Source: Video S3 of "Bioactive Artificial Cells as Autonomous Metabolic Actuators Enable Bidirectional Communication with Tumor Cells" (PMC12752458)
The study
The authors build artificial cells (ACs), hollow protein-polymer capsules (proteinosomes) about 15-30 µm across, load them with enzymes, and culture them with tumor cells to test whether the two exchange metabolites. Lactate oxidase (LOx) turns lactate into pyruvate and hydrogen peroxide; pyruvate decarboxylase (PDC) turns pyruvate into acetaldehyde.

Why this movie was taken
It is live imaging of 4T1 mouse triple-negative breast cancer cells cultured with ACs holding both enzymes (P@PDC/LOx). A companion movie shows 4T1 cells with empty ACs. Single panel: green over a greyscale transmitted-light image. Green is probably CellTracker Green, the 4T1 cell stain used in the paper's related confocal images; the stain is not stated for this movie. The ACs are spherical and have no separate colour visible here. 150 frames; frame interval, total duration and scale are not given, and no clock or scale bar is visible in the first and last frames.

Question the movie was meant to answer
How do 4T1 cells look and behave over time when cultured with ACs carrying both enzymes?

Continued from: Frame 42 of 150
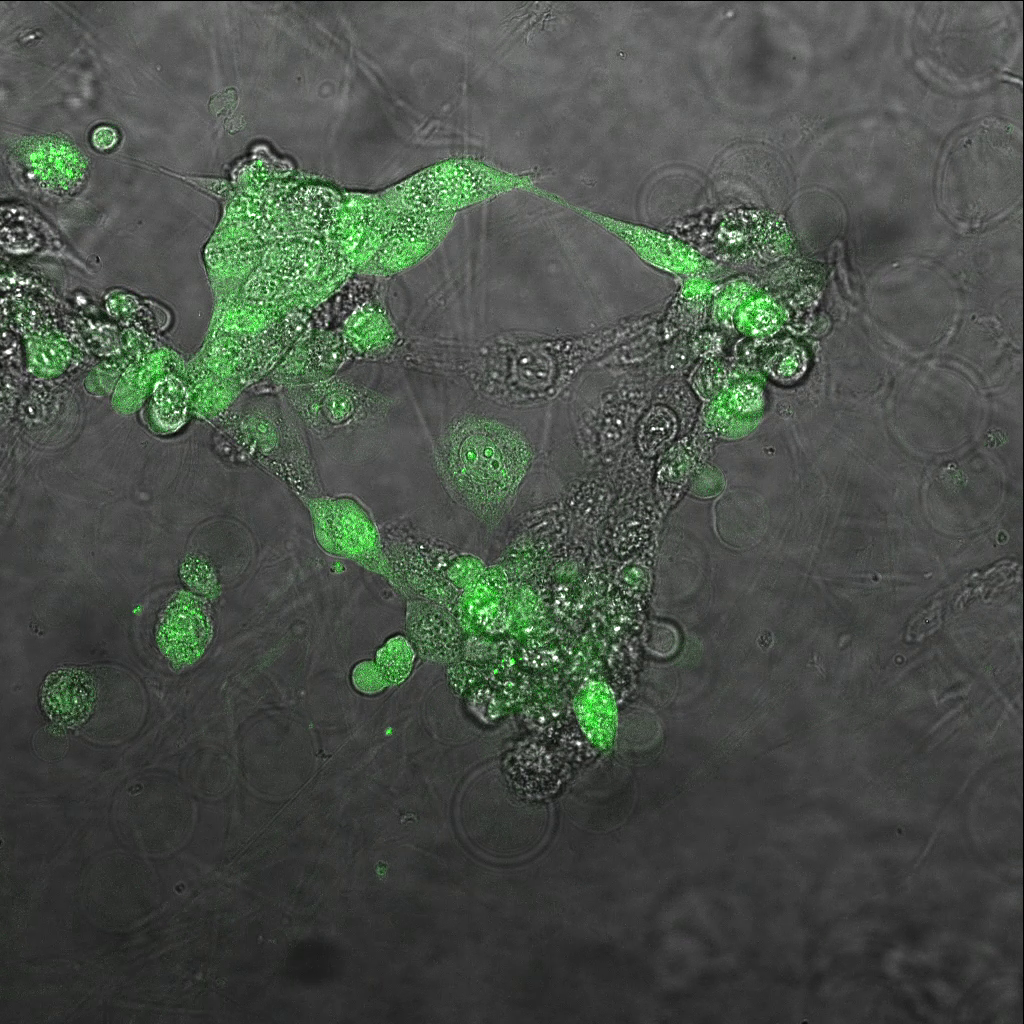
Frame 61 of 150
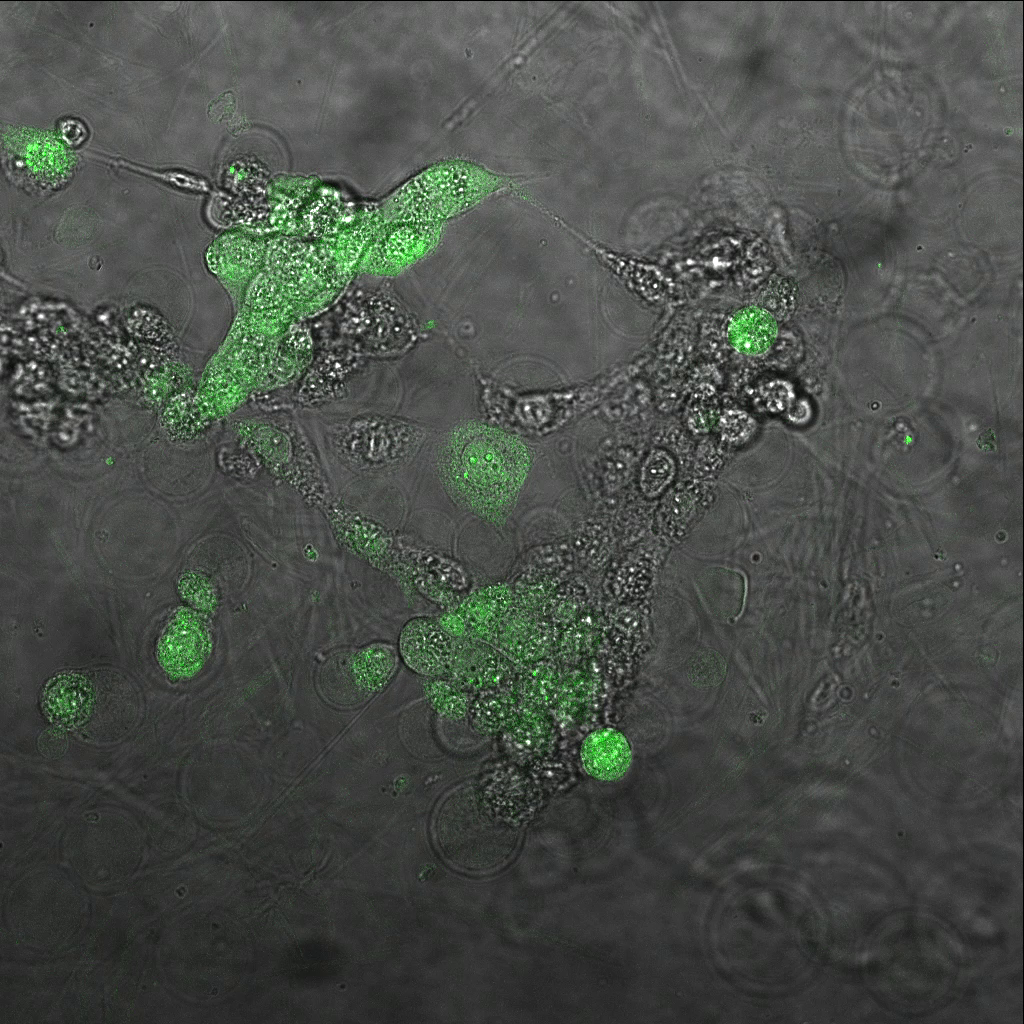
Lysis now claims most of the cells that had still held stain, leaving the 4T1 colony largely a scaffold of dead bodies. The spindle cell on the strand above the lower heap and the tether cell stretched across the large gap from the upper lobe both empty at frame 50. As each fades, stain spreads beyond its outline into a faint rounded swelling, so even elongated, attached cells appear to balloon as they leak. The left arm fades too, and the bleb-bearing cell beside the lower heap dims as its bleb swells to a pale shell.

The already emptied bridge cell recoils as its link to the upper lobe thins to a thread. Stored elastic tension could move it without live motility. The polygonal cell barely changes, as expected of a ghost holding bound dye.

Survival remains uneven. Two strongly stained cells, at the lower tip and in the opposite heap, round into smooth spheres, so their membranes probably hold though adhesion is lost. The upper lobe keeps its stain but contracts into lumps, while its corner cell balloons and empties. Its delay thus looks like later injury rather than escape. Peroxide or acetaldehyde remains a plausible, unmeasured cause.

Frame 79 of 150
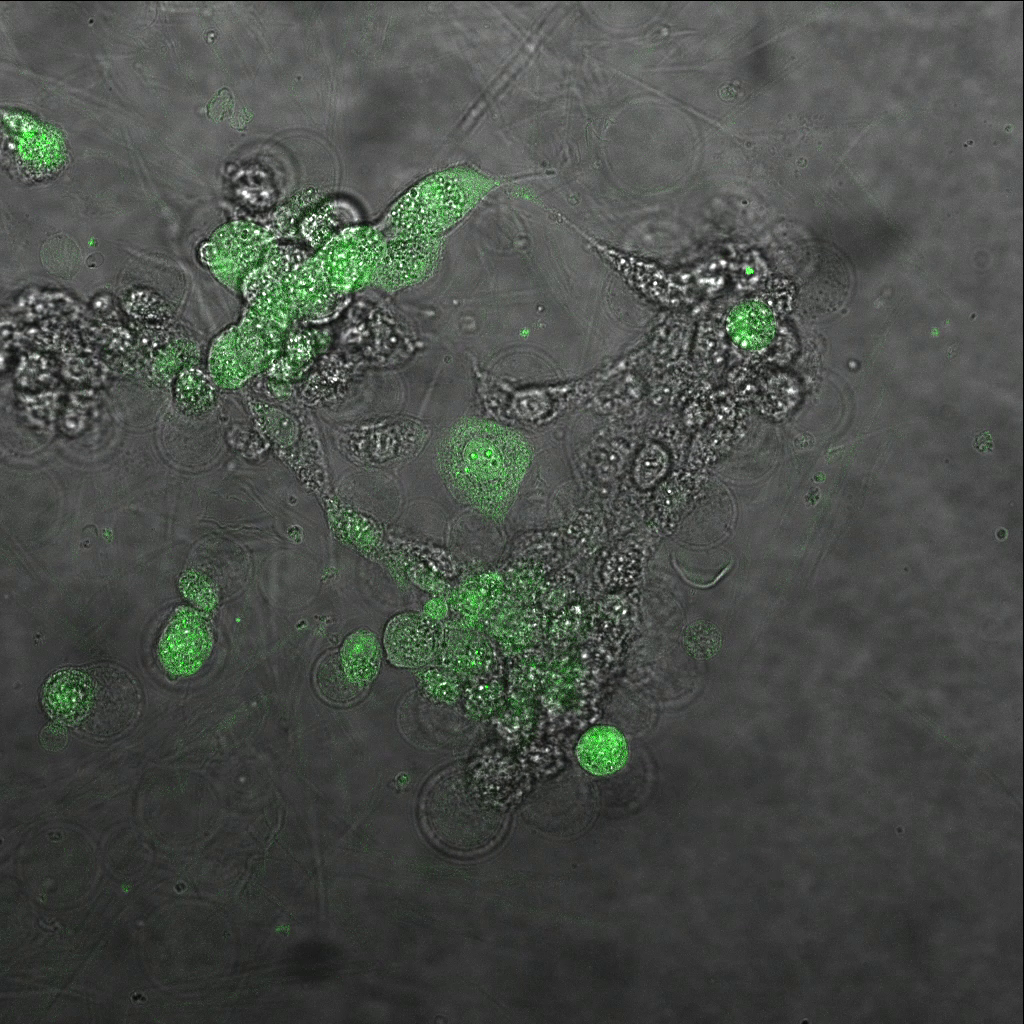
The last cohesive group of stained 4T1 cells, the upper lobe, is now contracting and failing piecemeal, while the ghosts around it change little. Its lower end draws up steadily and rounds off, and cell outlines bulge apart, so adhesion and probably junctions are weakening. Retained stain and this gradual shortening suggest that some cells still have intact membranes and working actomyosin, although passive recoil could contribute.

Two members show the swelling-then-loss sequence again. At the lobe's outer edge a stained bleb grows, turns pale and is gone within a few frames. On the side facing the large gap, a cell with a strongly stained centre puts out a bulge, then abruptly becomes a paler, smoother swelling, perhaps early leakage or a shift in focus. The dead corner cell's pale bleb expands further around frames 66-68 and fades from view.

A small, unstained spindle on the strand at that corner, present since the start, detaches and leaves view at frame 66. The dead tether cell across the large gap stays anchored. The two smooth spheres keep their stain, extending their survival as intact but detached cells. Slower loss here probably reflects fewer remaining vulnerable cells, not recovery.

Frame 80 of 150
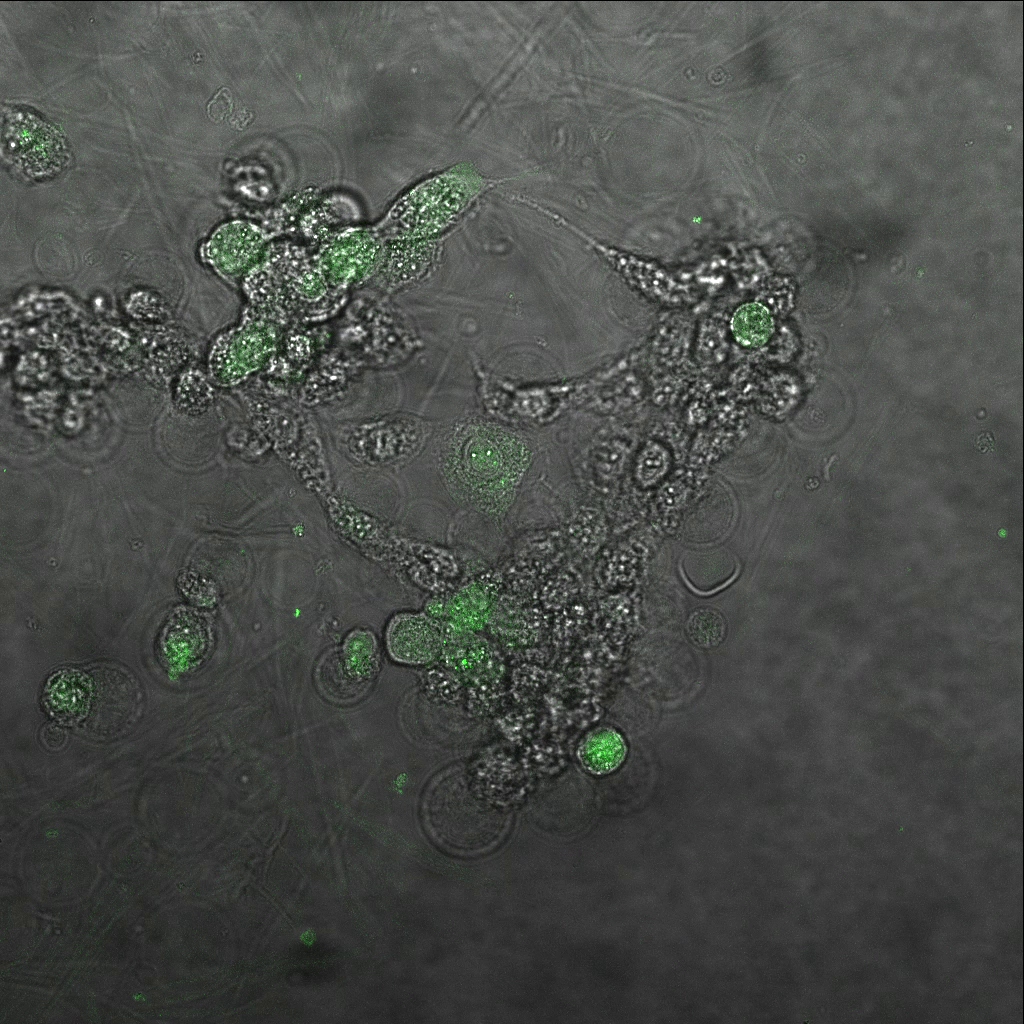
The 4T1 colony shows little real change here; the abrupt, field-wide loss of stain is probably a shift in focal plane rather than a wave of lysis. Living-looking cells, the two smooth spheres and the polygonal ghost all dim in one step, yet their positions and outlines hardly move. The ghost is a useful control: its stain, probably bound to protein, had stayed steady after its membrane failed, so a new membrane leak should not remove it. Cell edges also sharpen as the stain dims, and its nucleoli remain marked.

The upper lobe now shows separate stained patches, probably because its heaped cells lie at different heights, though leakage from some members cannot be excluded. Its outer tip draws back slightly along a thin strand, consistent with continuing contraction or passive recoil. Survival must therefore be judged from the following frames, not this drop.

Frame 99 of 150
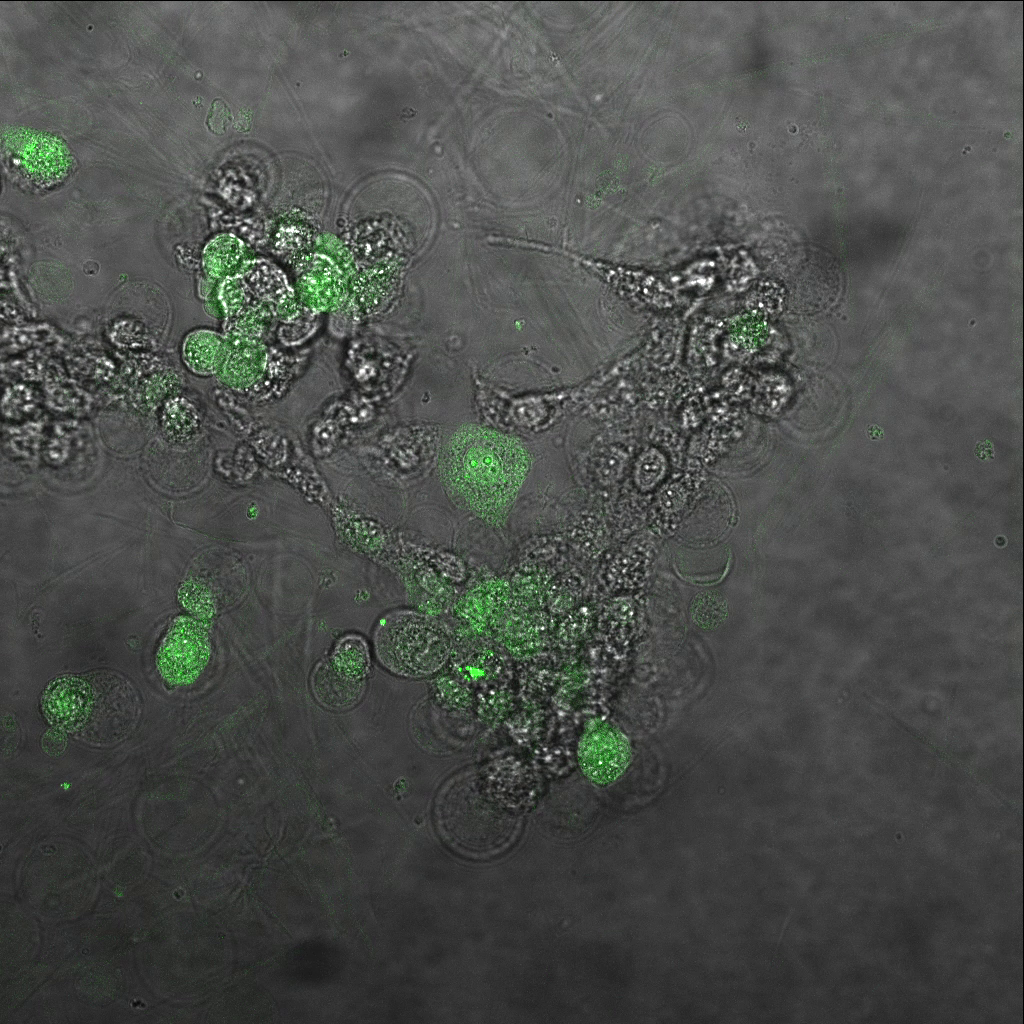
Returning stain confirms that the previous drop was a focal shift: the polygonal ghost and the cells brighten together in one step, which dead cells could not do by re-accumulating dye. Real death continues among the remaining intact 4T1 cells.

The upper lobe's outer cell releases the thread to the dead tether cell across the gap, shortens and rounds its tip. It holds stain for several frames, then empties abruptly, leaving a large pale shell over a granular body, again consistent with swelling followed by leakage. The rest of the lobe rounds into separate stained spheres and blebs, while granular dead cells on its inner side pull apart into a dark gap. Loss of adhesion, probably with residual contraction, would produce both.

The sphere in the opposite heap becomes irregular, granular and dim, so rounding only delayed its failure. The small bleb-bearing cell beside the lower heap nearly loses its stain at frames 93-98 but shows it again at frame 99, so it probably tilted or rose out of focus rather than emptied. The lower-tip sphere stays stained but bulges, perhaps an early bleb. The persistent stagger suggests differing tolerance or exposure to the presumed peroxide and aldehyde stress.

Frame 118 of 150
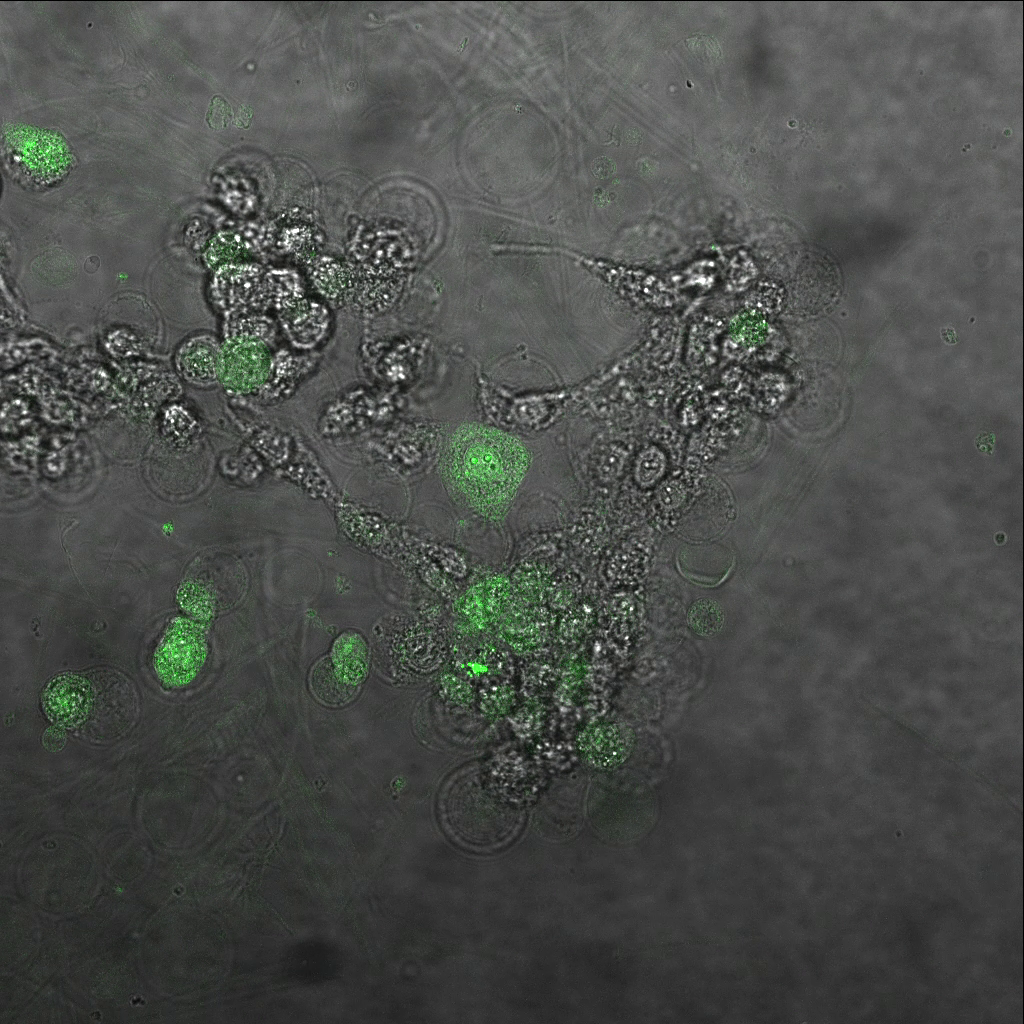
The last intact-looking 4T1 cells are now failing, leaving little in the colony that could still be alive. The lower-tip sphere first enlarges and pales, then a stained bleb bursts out at its free side by frame 104 as the body dims, and the bleb fades to a faint shell beside a granular body. This ordered loss fits leakage after a shared cytosol swells.

The upper lobe empties cell by cell. Its members facing the gap fade first; an outer cell inflates a smooth stained bleb that then disappears, leaving its body granular. Of the lower pair of spheres, one holds its stain until late, then dims, while its partner remains stained.

Beside the lower heap, the large pale balloon loses its smooth outline abruptly, probably by rupture, exposing a granular body. The small cell next to it regains full stain by frame 104 and then holds it steadily, although its own bleb is an old pale shell. Its dye may therefore be bound rather than enclosed by a working membrane.

The polygonal ghost and detached pair keep steady stain apart from brief focal dips, so retained dye alone does not prove survival.

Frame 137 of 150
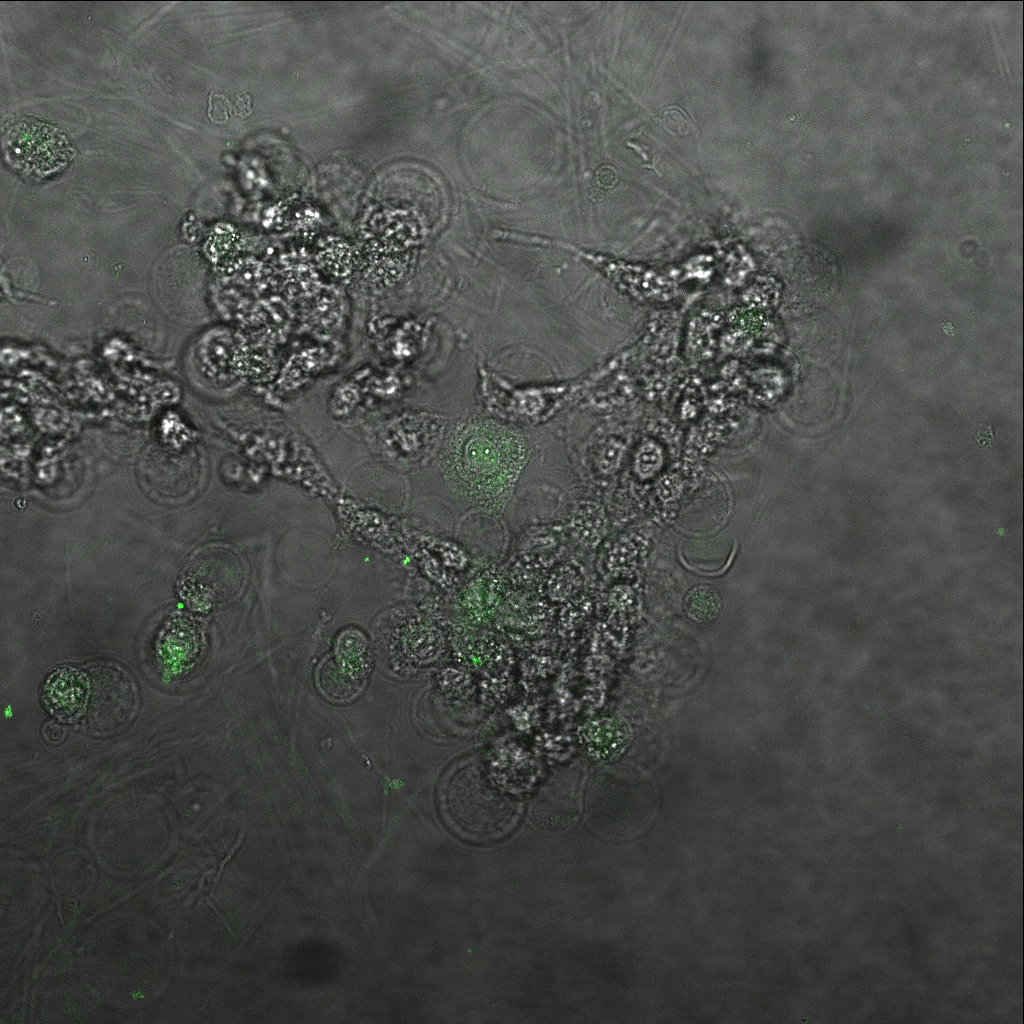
The upper lobe of the 4T1 colony loses its last clearly intact-looking sphere, while the rest of the colony has little left to change. Focus alternates between two planes, dimming the polygonal ghost and detached pair in step, so only matched planes are comparable. In the brighter plane, the lower sphere enlarges by about a third in outline area between frames 123 and 133 while paling, then has collapsed to a small granular body by frame 135. The dimmer plane shows the same loss by frame 134, so this is swelling followed by leakage, not defocus. Its smaller partner had already lost most of its stain and now sits within a pale shell.

Most of the lobe's other rounded cells lose their crisp outlines in both planes and slump into a granular mass, as expected when cortex and membrane no longer hold a cell's shape; one on the side facing the gap keeps a rounded rim. A granular cell at the lobe's outer side, pale at frame 123, is stained again by frame 135 in the same plane, probably because the heap settles into focus. Returning stain is thus no sign of survival, and no stained cell visibly respreads. Enzyme-derived peroxide or aldehyde remains a plausible but untested cause.

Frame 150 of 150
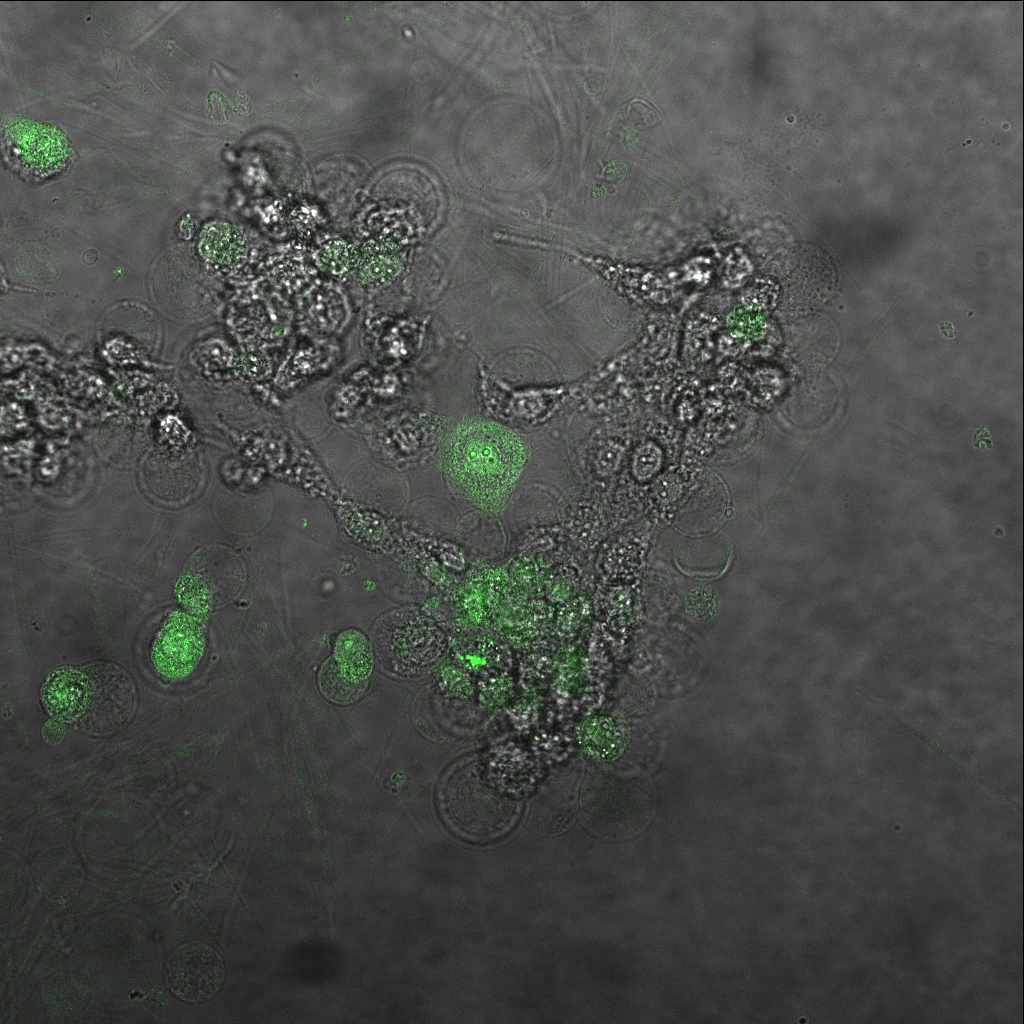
The 4T1 colony has reached a nearly static end state, with cell death largely complete. The stain returns in a single step as the focal plane shifts back. The polygonal ghost brightens along with the rest, so this is not recovery. After that, the ghost, the detached pair and the small cell beside the lower heap hold their brightness and shape. No cell crawls or respreads, as expected once few cells have working actomyosin. Granular bodies remain, and the dead strands still bridge the gaps.

Only the upper lobe still changes. The pale shell around its lower pair disappears around frames 139-140, probably by rupture, and the heap slumps. A rounded stained cell comes into view in its middle, in both planes, and pales by about a third by frame 150 while a nearby sphere stays steady. Slow leakage or settling out of focus could explain that. Steady stain elsewhere may be bound dye, so a few survivors cannot be excluded.

The sequence of retraction, blebbing, swelling and leakage fits peroxide or aldehyde injury. In the companion movie with empty capsules, 4T1 cells stay spread and fill their gaps over the same number of frames, so neither capsules nor culture alone need cause this. Light dose was not shown to match.

